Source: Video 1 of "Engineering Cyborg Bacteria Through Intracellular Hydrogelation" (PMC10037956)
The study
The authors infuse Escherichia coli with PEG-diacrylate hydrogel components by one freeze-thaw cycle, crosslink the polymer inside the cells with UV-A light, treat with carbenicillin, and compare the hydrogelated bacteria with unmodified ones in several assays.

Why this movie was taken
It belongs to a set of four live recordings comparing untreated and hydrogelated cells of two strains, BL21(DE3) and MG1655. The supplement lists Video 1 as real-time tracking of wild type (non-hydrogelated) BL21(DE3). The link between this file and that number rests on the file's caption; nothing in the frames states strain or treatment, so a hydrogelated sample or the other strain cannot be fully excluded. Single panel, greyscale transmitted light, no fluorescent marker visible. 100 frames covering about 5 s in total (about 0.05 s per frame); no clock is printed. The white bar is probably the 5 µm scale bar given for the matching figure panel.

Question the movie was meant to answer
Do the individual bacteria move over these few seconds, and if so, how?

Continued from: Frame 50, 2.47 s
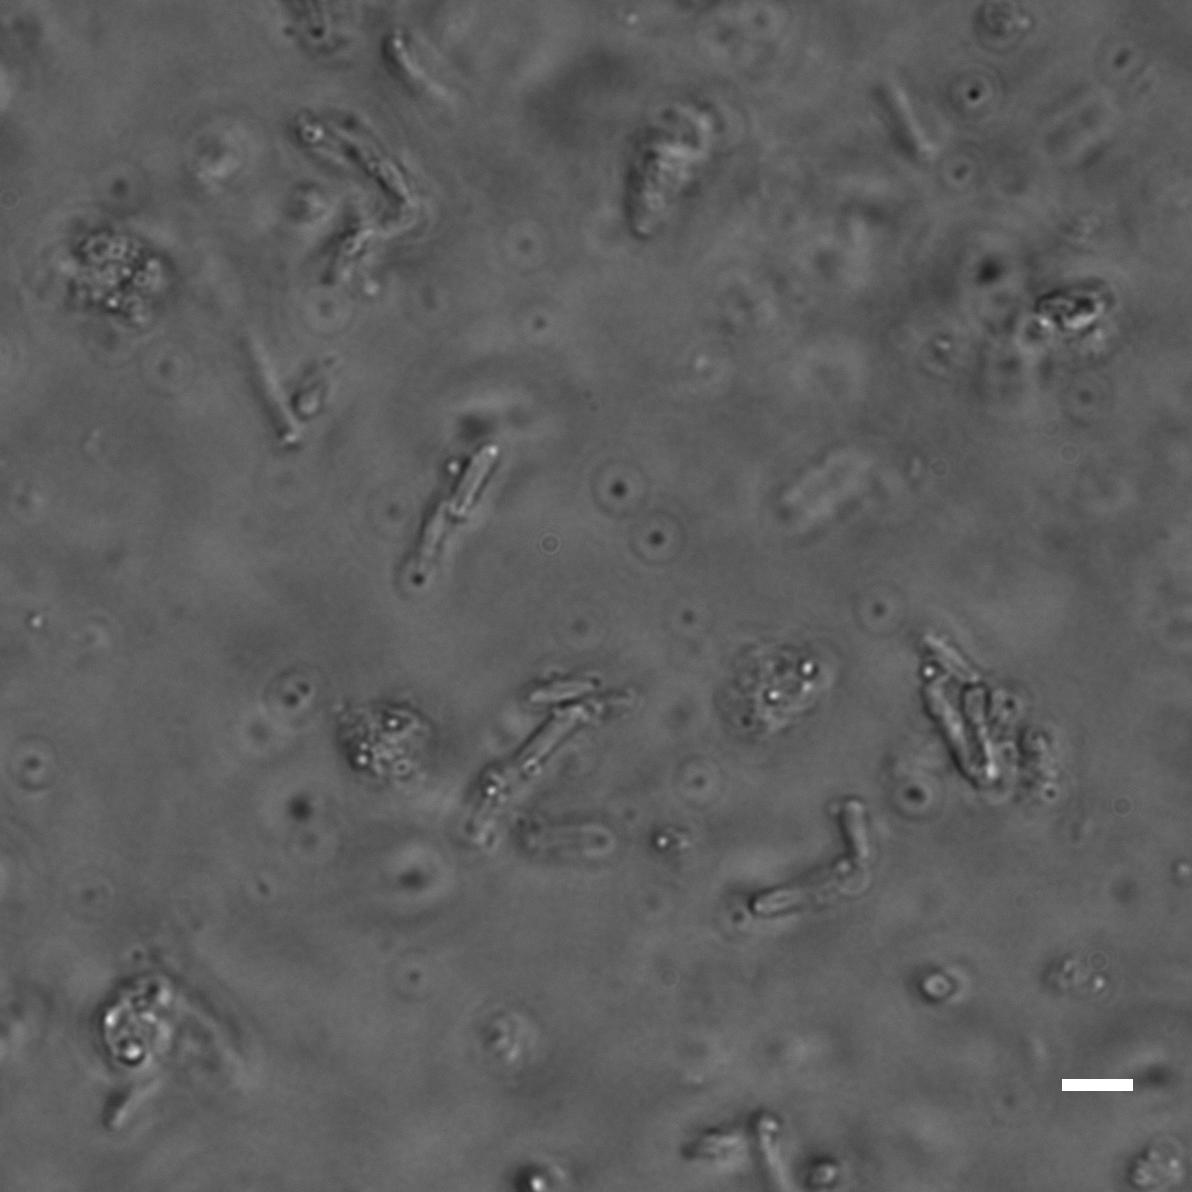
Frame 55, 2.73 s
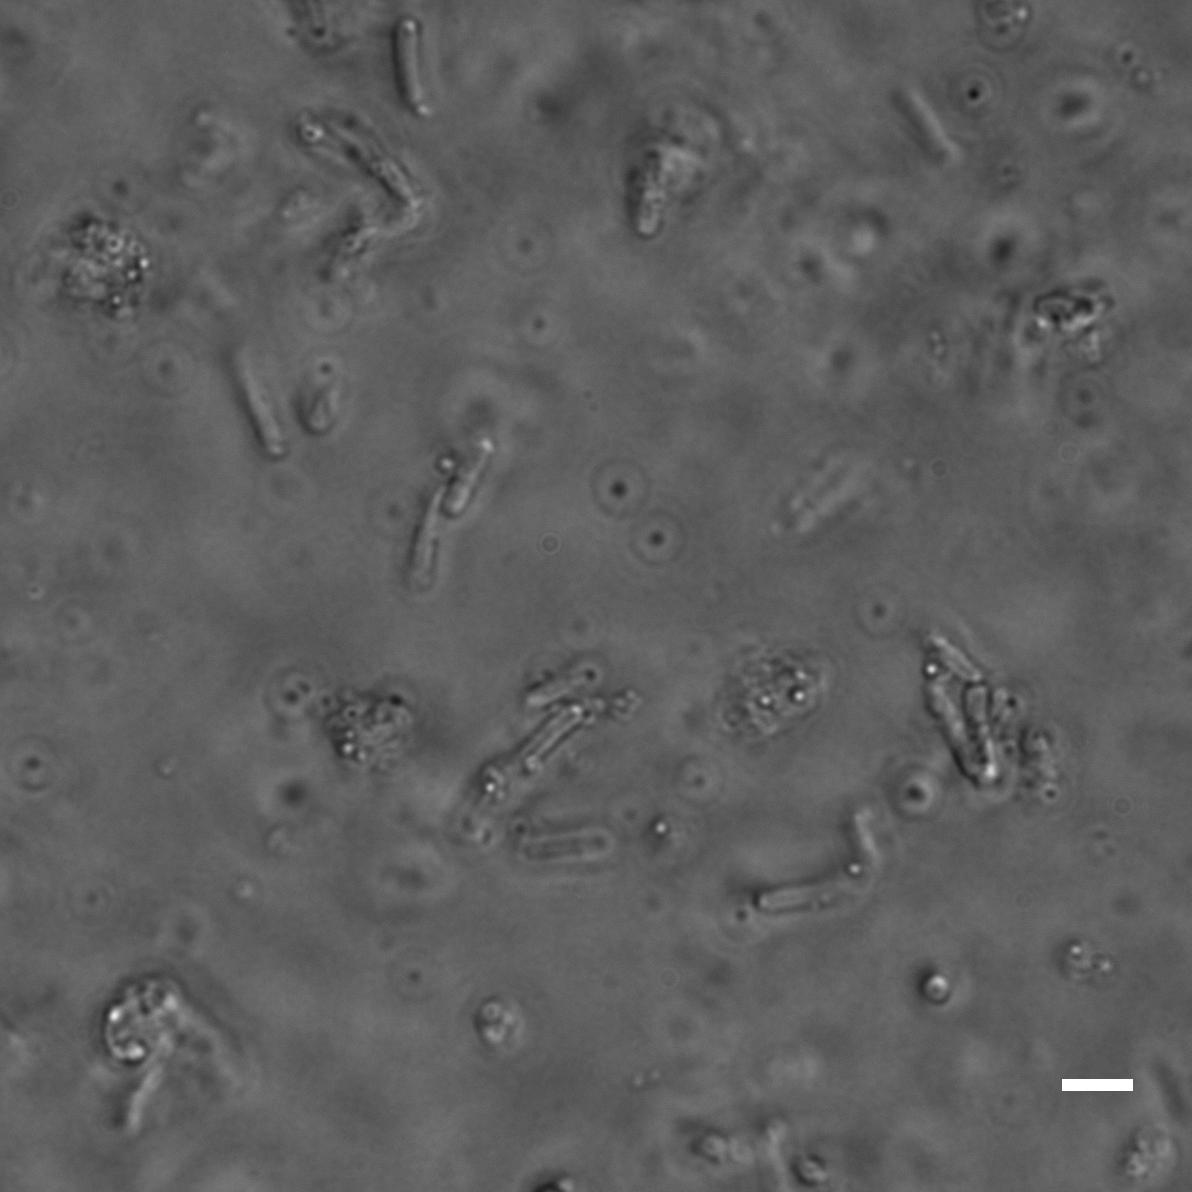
The free cells are still being turned back and forth and moved through focus without swimming. The second upper-right rod swings almost to vertical over the first few frames, then tips back by about 20-25° late in the interval, ending less than 2 µm away. The first rod there, long out of focus, changes from an elongated blur to a round shadow, probably because it now stands end-on. A rod at the top edge sharpens at once along its length as it levels into focus, then steepens toward vertical, also without a lengthwise run. The short rod below the V-shaped pair stays nearly end-on.

The small rod beside the long rod at left blurs, then reappears steeper with a wider gap between them, so the two were probably only passing close rather than joined.

In the central chain, the lower cell steepens and its upper pole slides alongside its neighbour, restoring the offset seen earlier. This repeated slipping again favours two cells adhering near their poles over an uncut septum. The horizontal rod below the lower chain refocuses in place, so it probably bobs or rocks, perhaps loosely tethered. The fast turning remains unexplained.

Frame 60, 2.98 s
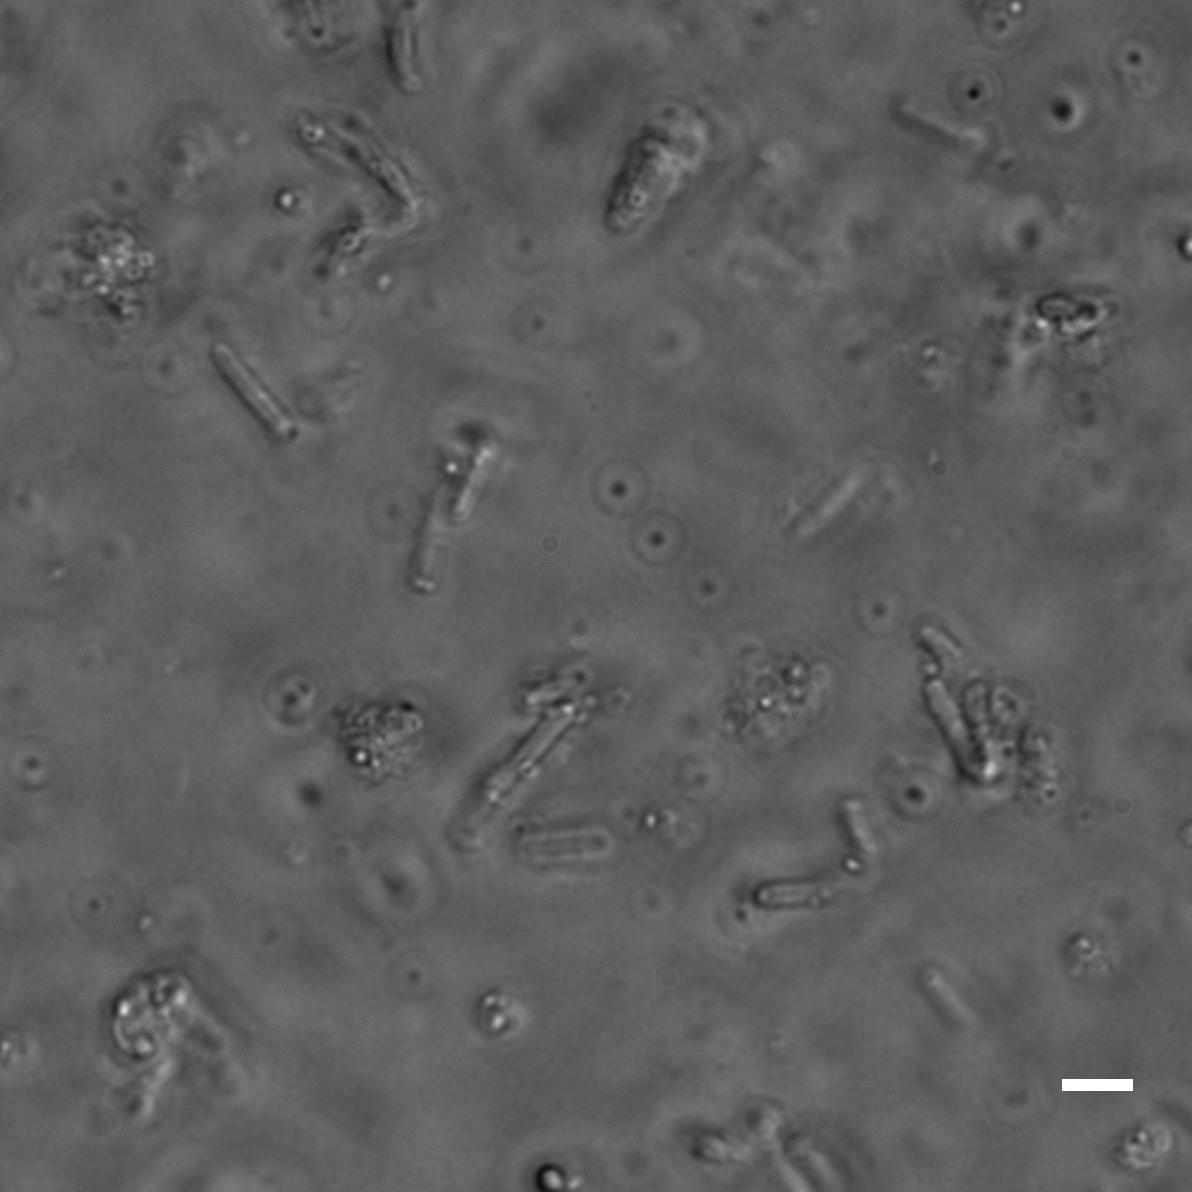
The free cells are still being turned in three dimensions without a sustained run. The short rod below the V-shaped pair tips from nearly end-on to lying oblique: it lengthens over the first three frames, then leans further, with its centre only about 1 µm away. The long rod at left flattens by about 20° and the second upper-right rod by about 30°, both mostly in one direction and with little travel.

The rod at the top edge is an exception, slipping roughly 1.5-2 µm along its axis over several frames and partly leaving view. That could be weak propulsion, but the shift is brief and slows, so random drift remains plausible.

The clump near top centre changes from a narrow to a broad wedge, probably by turning over. Since aggregates are also turned, passive driving or local fluid motion gains some support.

The chain below straightens without separating, while the central chain's cells stay offset but close, again suggesting compliant contacts.

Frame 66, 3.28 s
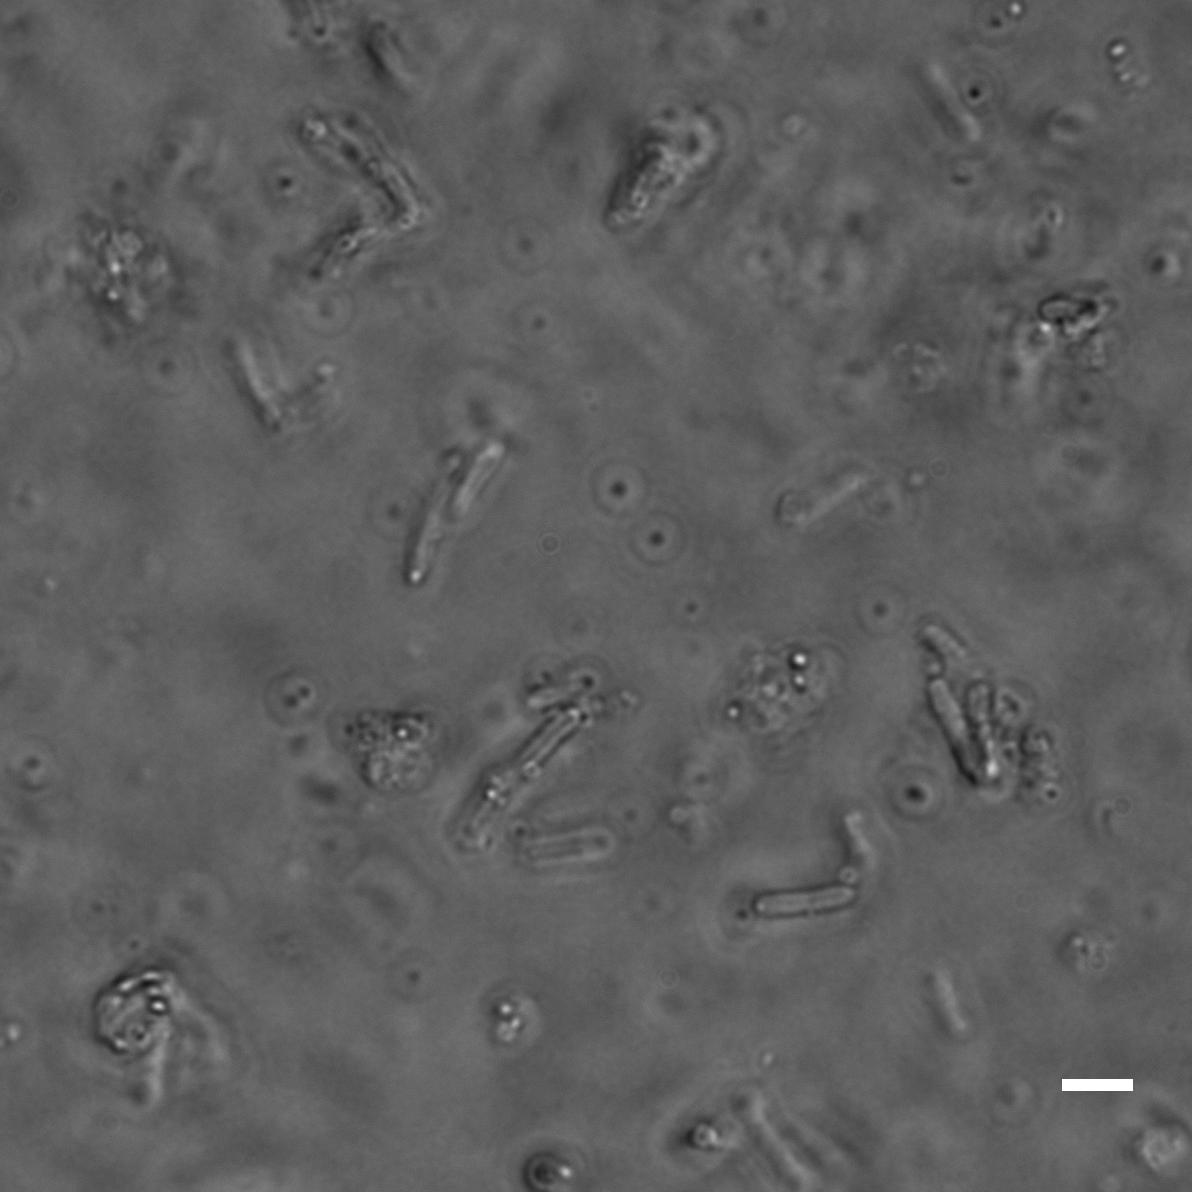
The free cells are still turning and tilting without a run, and the exception noted last time has lost weight. The rod at the top edge, which had slipped lengthwise, swings roughly 30° from vertical, blurs and comes back into view, ending about 1-1.5 µm from where it began. Random driving would give such a reversal; steady flagellar thrust would not.

The second upper-right rod steepens by about 30°, mostly in the first three frames, undoing its previous turn while its centre moves under 2 µm. The long rod at left steepens and looks shorter as it blurs, so it is probably tilting out of focus while the small rod beside it sharpens and leans toward it.

In the V-shaped pair, the longer cell levels into sharp focus and its near pole still meets its neighbour, again consistent with a flexible contact. The central chain's cells sharpen while lying partly side by side, which further favours adhesion over a septum. The unexpectedly fast turning remains unexplained.

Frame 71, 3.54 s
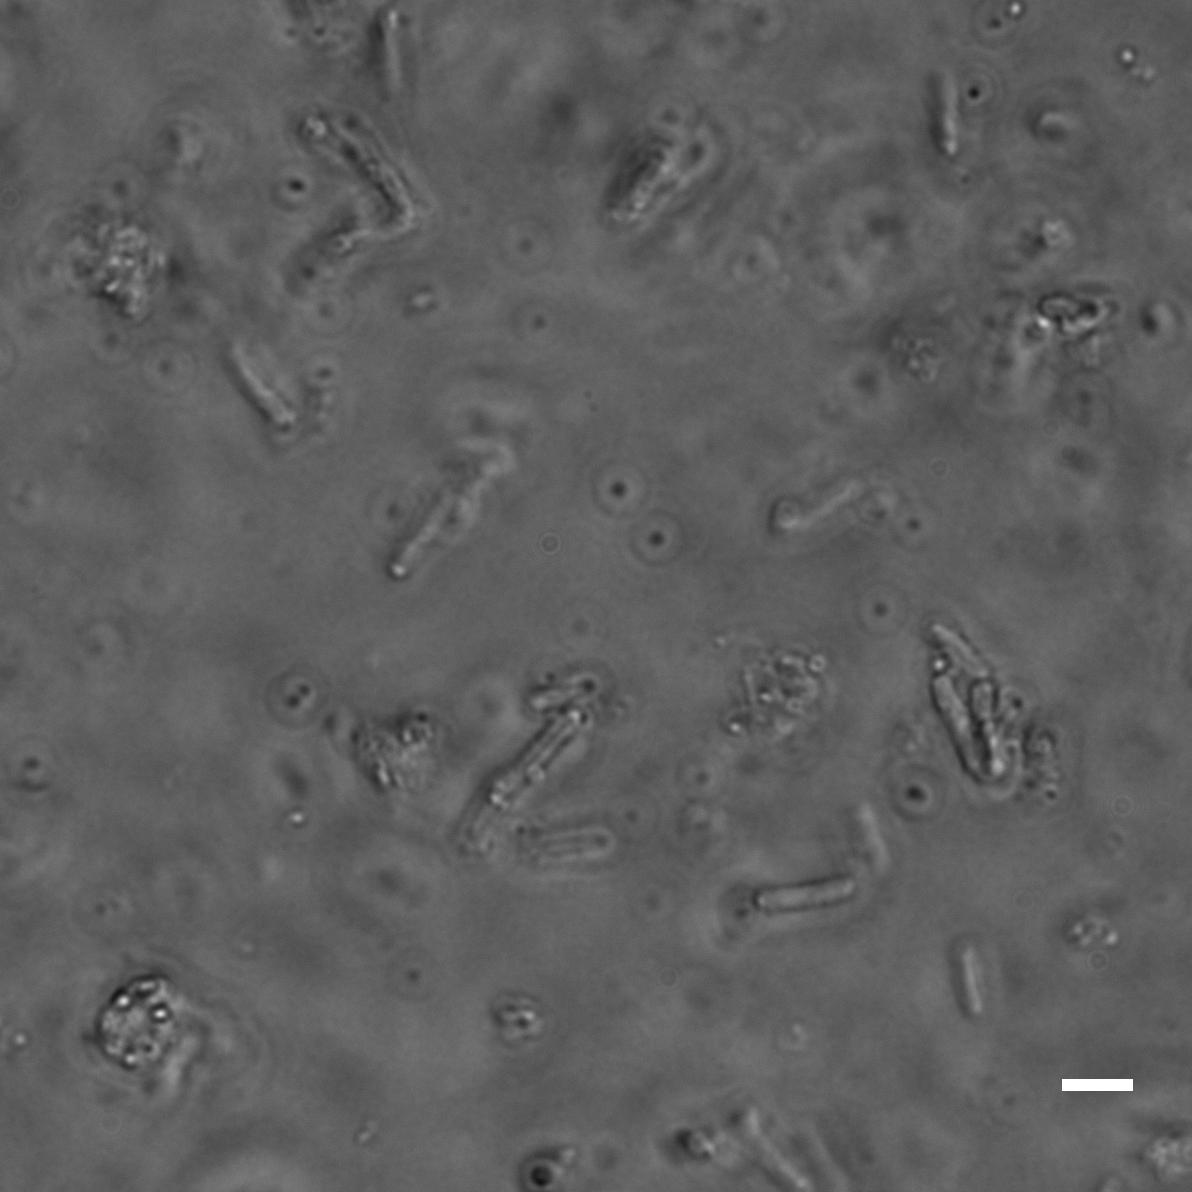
The free cells are still being reoriented without swimming. The second upper-right rod steepens, tips back, then swings nearly vertical in the last two frames, while its centre shifts only about 1 µm. The short rod below the V-shaped pair also turns late toward vertical, moving under 2 µm and mostly sideways. Such reversals and sideways steps fit passive driving better than flagellar thrust, though the speed remains unexplained.

The upper cell of the central chain loses focus almost at once while the lower cell flattens, probably because the pair tilts in depth about its flexible contact.

In the V-shaped pair, the shorter cell shifts outward and blurs while keeping its lean, and a gap of about 2 µm opens between the near poles. The granule at their joint also drops out of view. This may be real detachment, but an earlier gap closed again, so tilt remains possible.

The kinked chain's lower arm blurs while its upper arm stays put, so my earlier "fixed" reading probably applies only to the upper arm.

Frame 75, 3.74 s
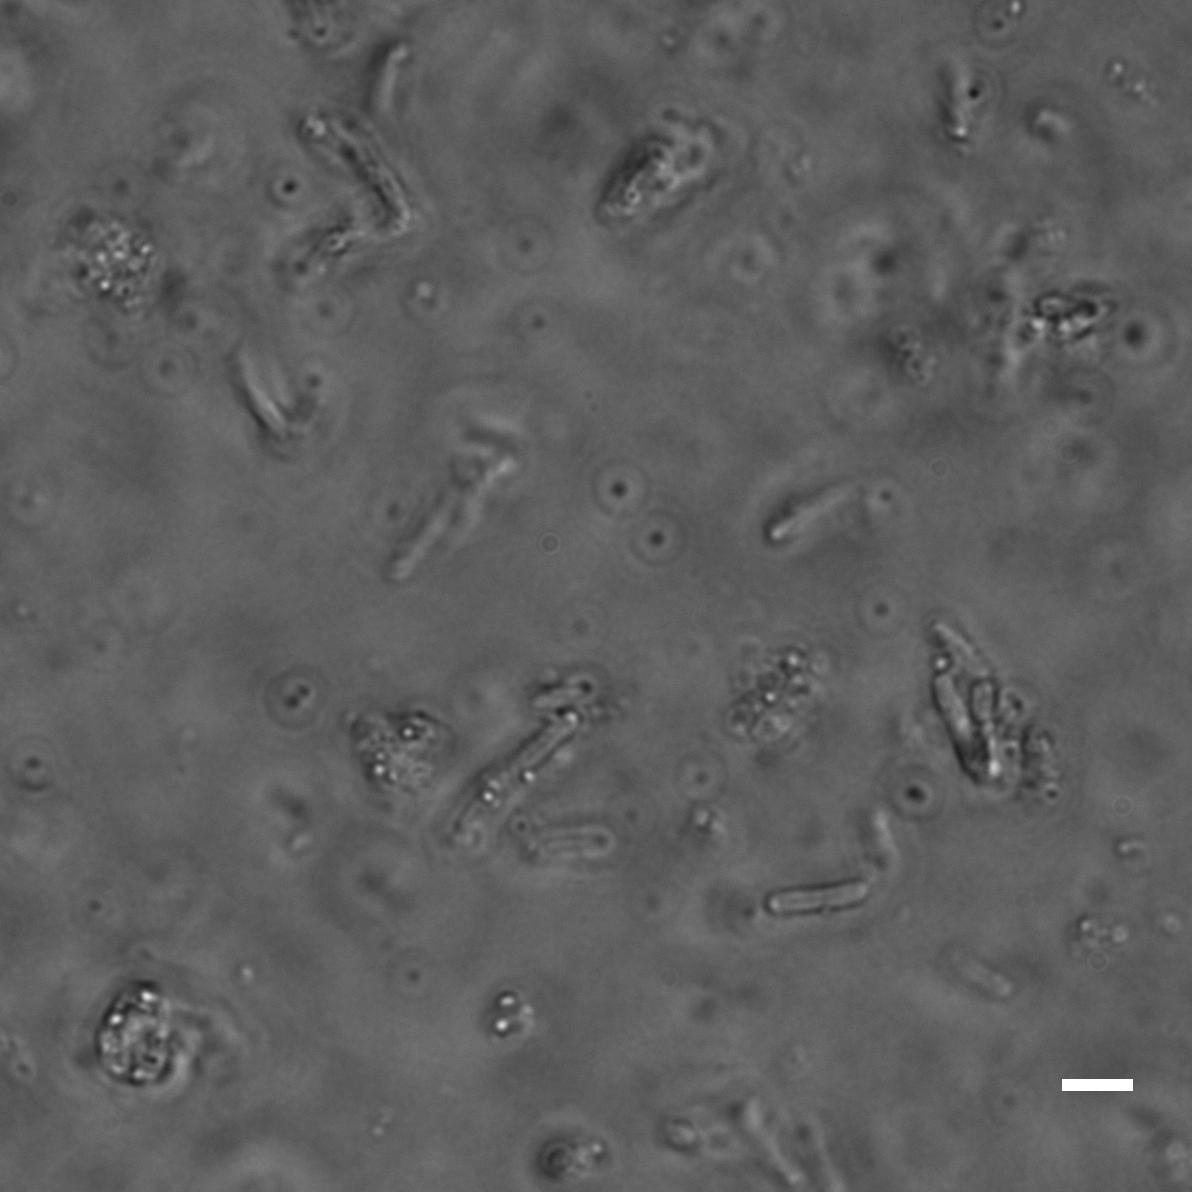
The free cells are still being tipped through three dimensions without a run. The short rod below the V-shaped pair is clearest: it foreshortens as it tips toward end-on, then lies over on a new diagonal and blurs, all within about three frames. Its apparent turn is about 50°, yet its centre moves only about 1 µm, so much of this is out-of-plane tilting. The second upper-right rod also blurs at its upper end while its lower pole stays sharp.

In the V-shaped pair, the longer cell shifts about 1 µm toward its partner and the gap narrows, nearly closing in the first frame. Last time's opening therefore need not have been lasting detachment, though contact is not clear now.

Right of the central chain, the slender rod sharpens at its lower pole as it probably levels. The clump near top centre broadens again, so aggregates are also turned, favouring passive driving. The turning speed remains unexplained.

